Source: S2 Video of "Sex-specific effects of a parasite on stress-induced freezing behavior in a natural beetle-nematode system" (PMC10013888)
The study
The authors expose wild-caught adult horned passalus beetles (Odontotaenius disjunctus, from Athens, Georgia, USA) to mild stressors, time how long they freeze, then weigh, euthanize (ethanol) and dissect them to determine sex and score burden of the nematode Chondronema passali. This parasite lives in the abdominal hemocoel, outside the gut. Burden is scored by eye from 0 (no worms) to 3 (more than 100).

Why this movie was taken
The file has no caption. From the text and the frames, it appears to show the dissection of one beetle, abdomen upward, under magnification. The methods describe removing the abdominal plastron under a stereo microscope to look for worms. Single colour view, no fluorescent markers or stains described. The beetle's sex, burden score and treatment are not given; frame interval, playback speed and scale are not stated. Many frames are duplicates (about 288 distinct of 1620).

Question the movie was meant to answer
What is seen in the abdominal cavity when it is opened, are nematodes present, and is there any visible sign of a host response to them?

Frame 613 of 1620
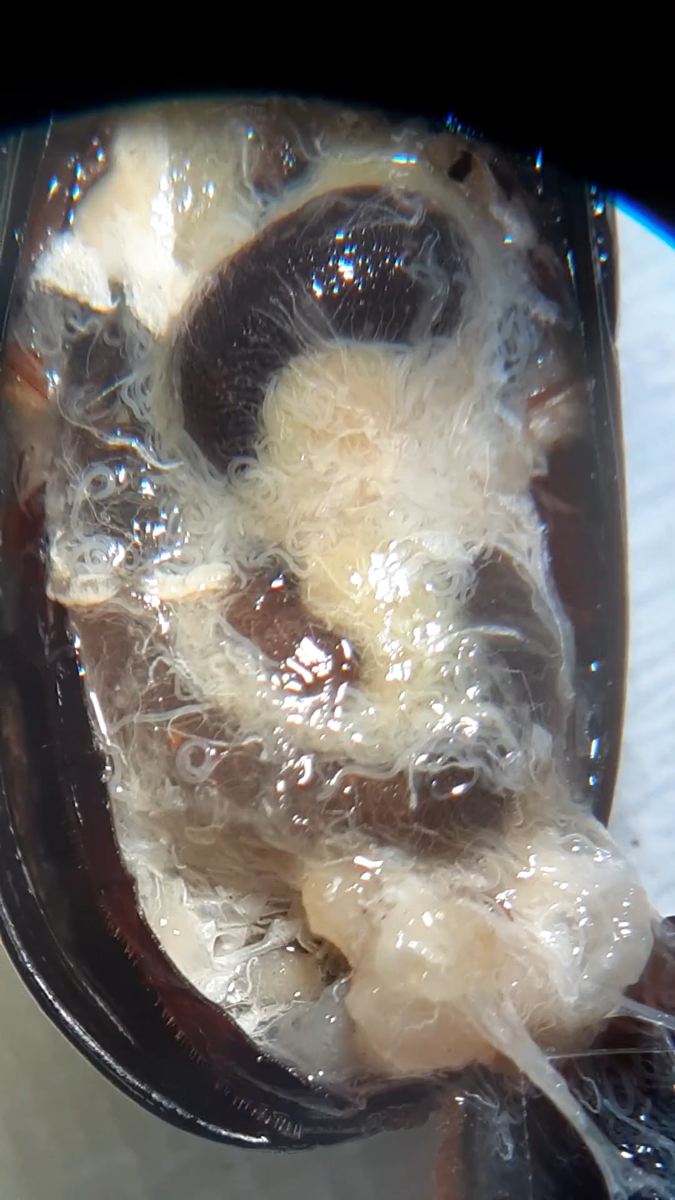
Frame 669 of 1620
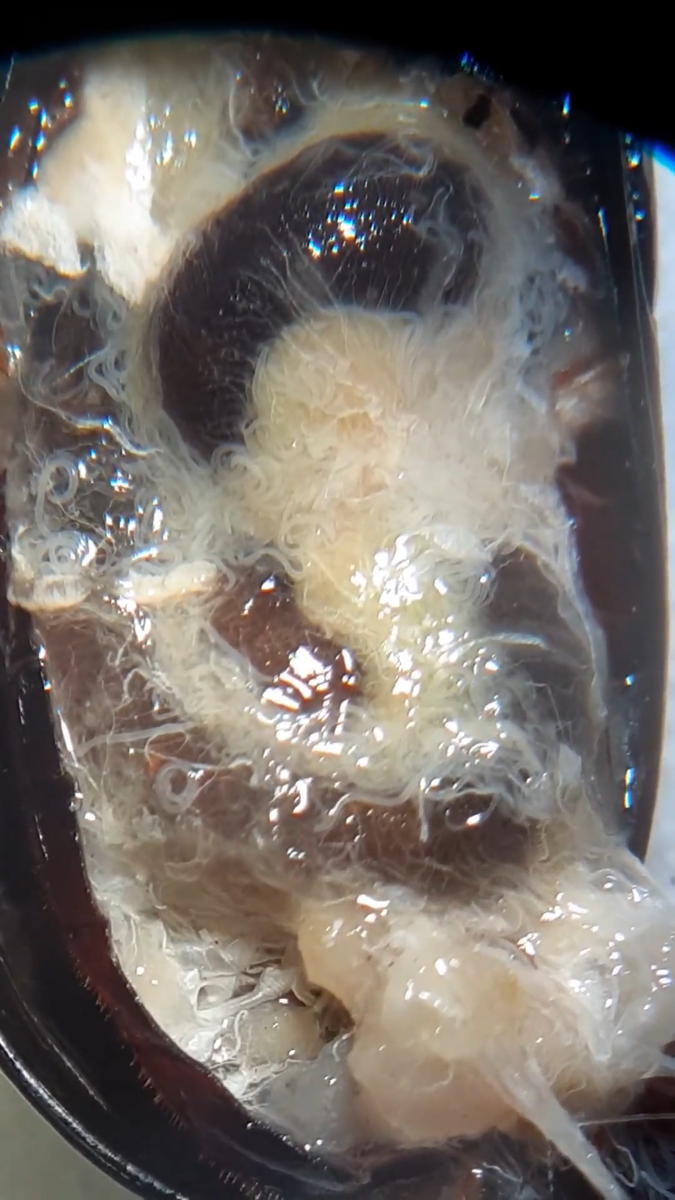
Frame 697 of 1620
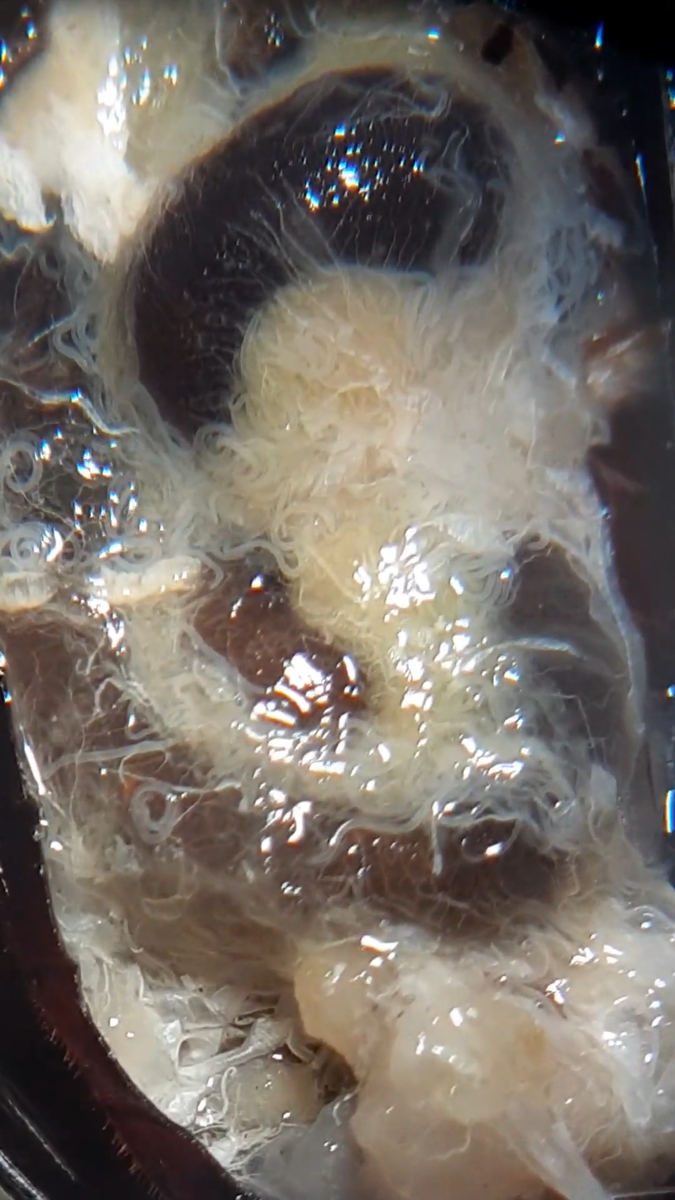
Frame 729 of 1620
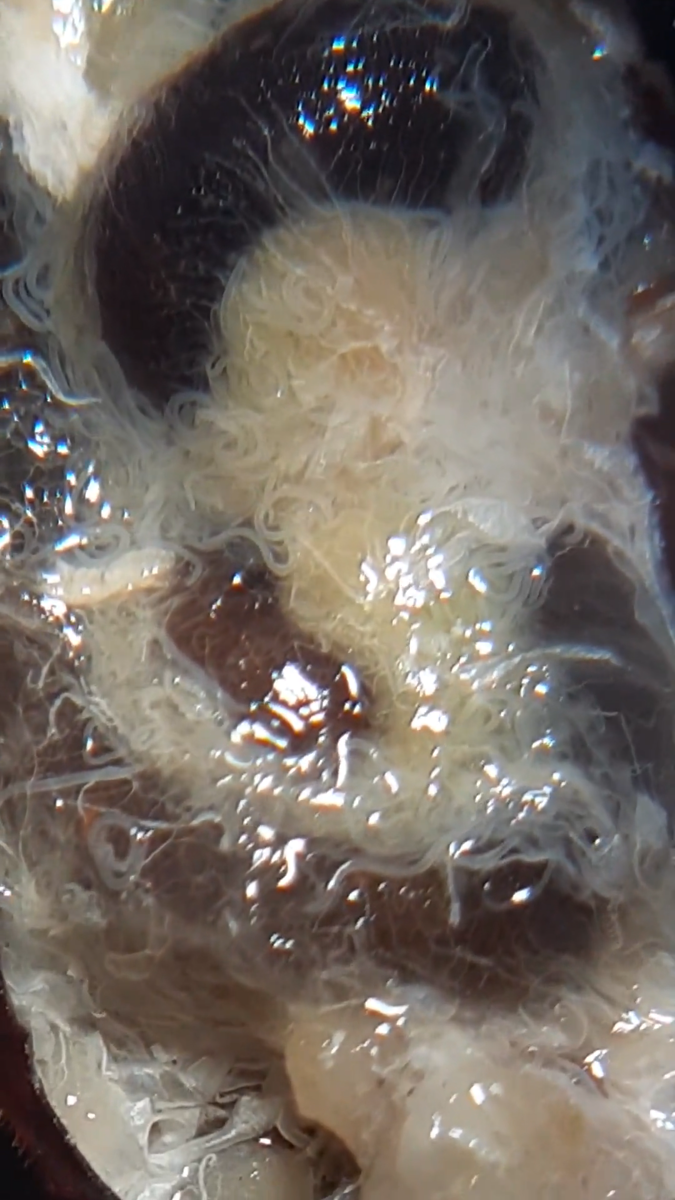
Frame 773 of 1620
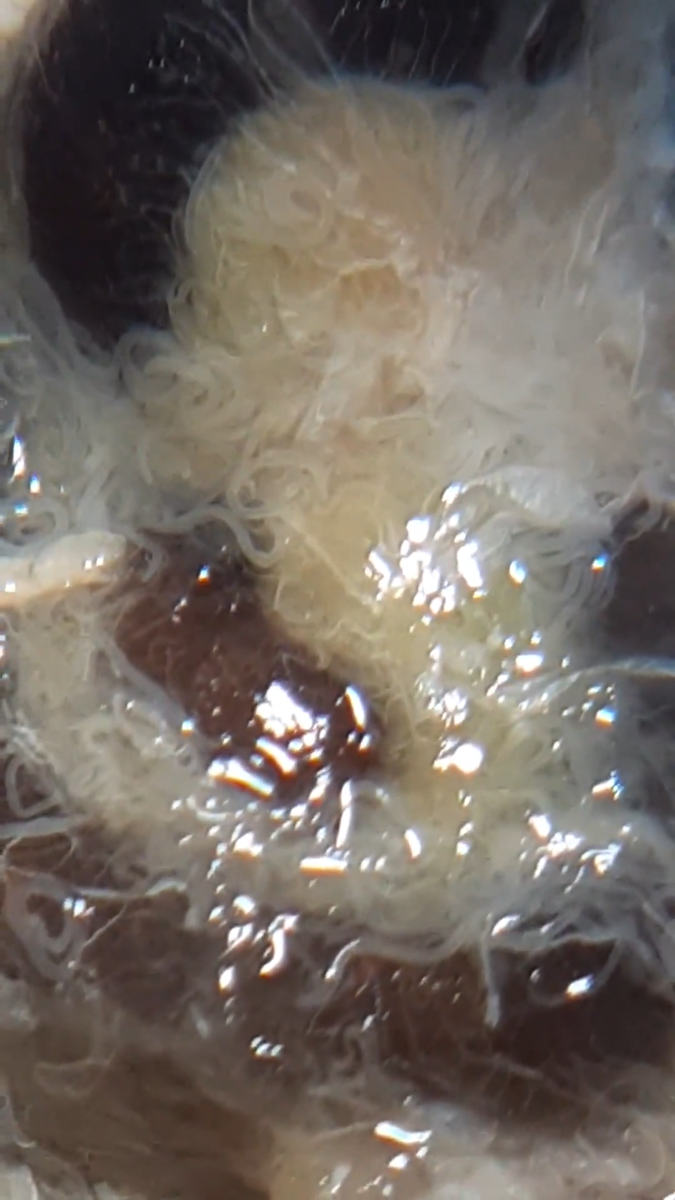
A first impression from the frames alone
Hemocoel nematodes keep bending after their host was euthanized. Seen: smooth, unbranched bodies change posture with no instrument near them, while adjoining tracheae and gut wall hold still. A flank worm closes a hook and then a ring (430-669), an S over the last gut loop draws into a U (about 1000-1150), a body on the cream mass winds its end into a spiral (about 1028-1252), and a flank loop narrows again (1408-1561). Different sites and timings favour independent animals over recoil of one host tissue. Background: the beetles were euthanized in ethanol before dissection. Inference: some worms either tolerate the exposure or are shielded from it by cuticle and hemolymph, so they might outlive a dead host and possibly leave the carcass. Real speed is unknown because playback speed is not stated.

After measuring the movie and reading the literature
Beetle's parasitic worms still bending when opened
In one beetle filmed while being dissected, at least two parasitic roundworms visibly bent by themselves, but the film cannot tell whether they had met the alcohol used to kill beetles in this study or how long they would live.

What cannot be tested comes first: the movie has no caption, so whether this beetle met ethanol, at what dose and how long before opening is unknown. There is no second dissection and no dead-worm control.

The opened abdomen is packed with pale, smooth, unbranched worms like those in Fig 1. Three of the four bending events described by the first reader hold up, at two sites and in at least two worms.

In the hollow at image left, a worm lies as an open hook from frame 430 to about 532. Its end draws back, meets a fine tracheal branch and closes to a ring by 610-616. Landmarks around it move 0.6-2.8 px, while flow path near the tip reaches 17 px against a window median of 4.1. Over the last gut loop an S becomes a U: its edge moves 18 px one way and 31 px back, while two fixed edges span about 4 px. This is the only measured reversal. Later, a loop in the left hollow changes shape (patch correlation 0.61, against 0.99 or more in three nearby controls), but it does not return to its earlier form, so I withdraw the narrow-wide-narrow reading. One patch at the hollow's right rim also changed, for reasons I could not settle. The coil on the cream mass fails: its patches move no more than the rest of the mass (3.9 vs 4.15 px, p=0.85).

The reversal and the tip-led closing favour muscular bending over drainage or recoil, at about 92% for at least one live worm. Motion is seen; muscle as its cause is inferred. Shifting glints mean fluid may help in the gut-band case.

The ethanol story is untested. The paper says beetles were 'euthanized with ethanol and dissected'; an earlier paper in this system says killed and immediately dissected. Brief exposure, shielding, or no exposure would each leave worms moving. Poor ethanol entry through nematode cuticle is already discussed for C. elegans. No worm is seen leaving the body.

The nearest paper is the source itself, which cites this movie for never having seen melanized or killed worms at dissection, implying live ones. Nematode larvae leaving dead hosts are known in rat lungworm. What remains is the tracked bending of at least two worms in one beetle: true, modest and expected. Figs 1-3 and the S1 File text were read; the S1 File figure could not be opened. Timed survival after measured ethanol, in intact dead beetles, would be needed for more.

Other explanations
1. Drainage or drying moving passive worms. For: glints shift, strongly about frames 1000-1060 during S-to-U; two of the three confirmed events have no measured reversal. Against: gut-band edge reverses and neighbouring points first move oppositely; hook-to-ring is tip-led and passes landmarks that stay within 2.8 px. About 0.06 as the whole cause; it may contribute. No dead-worm control exists to test it.
2. Host recoil or gut contraction: gut-band fixed edges 3.6-4.0 px and flank landmarks 0.4-2.8 px speak against. About 0.02.
3. Camera, focus, splice or duplicates: under 0.01.
4. The filmed beetle was not exposed to ethanol before opening: not excluded, no caption. About 0.2; motion stands, ethanol claim falls.
5. Special ethanol tolerance: about 0.1; untested. In C. elegans very high external ethanol (400 mM) is used, thought to reflect poor cuticle penetration (internal estimate 20-60 mM, disputed).
6. Worms outlive the host for long or leave the carcass: untested; 0 worms seen leaving.

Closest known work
Nearest: PMC10013888 (source, opened) - same movie, no killed worms seen at dissection. Left as new: only the tracked bending of at least two worms in one beetle.
PMC4382113 (opened, passages): same host and worm, killed in ethanol and immediately dissected, heavy infection in a freshly-killed specimen; no motility in passages read.
PMC5746793, PMC6530861 (opened, passages): same system, infection scoring.
PMC10410370 (opened, passages): rat lungworm larvae actively leave dead, crushed snails in water over 24 h; nematodes outliving a dead host is known; different host, no ethanol.
PMC5676223 (opened, passages): C. elegans ethanol and cuticle penetration.
PMC9085876 (opened, passages) and PMC7339059 (opened): nothing on this point in what was read.
Ten searches found no open paper on C. passali motility after host killing; pre-PMC life-history work was not reachable.

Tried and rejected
Cream-mass coil as an independent mover: patch test negative. Flank loop narrow-wide-narrow reversal: not borne out by patch correlation. Dense flow in gut-band and cream windows: glare and low texture, unusable. Raw landmark tracks from 1360: camera settling up to 9 px; redone from 1402 with common-mode removal. Hole segmentation: failed about 1522-1546. Real speeds: playback rate unknown, none given. Image-right flank viewed first, mostly steady by eye. S1 as control: unsuitable.

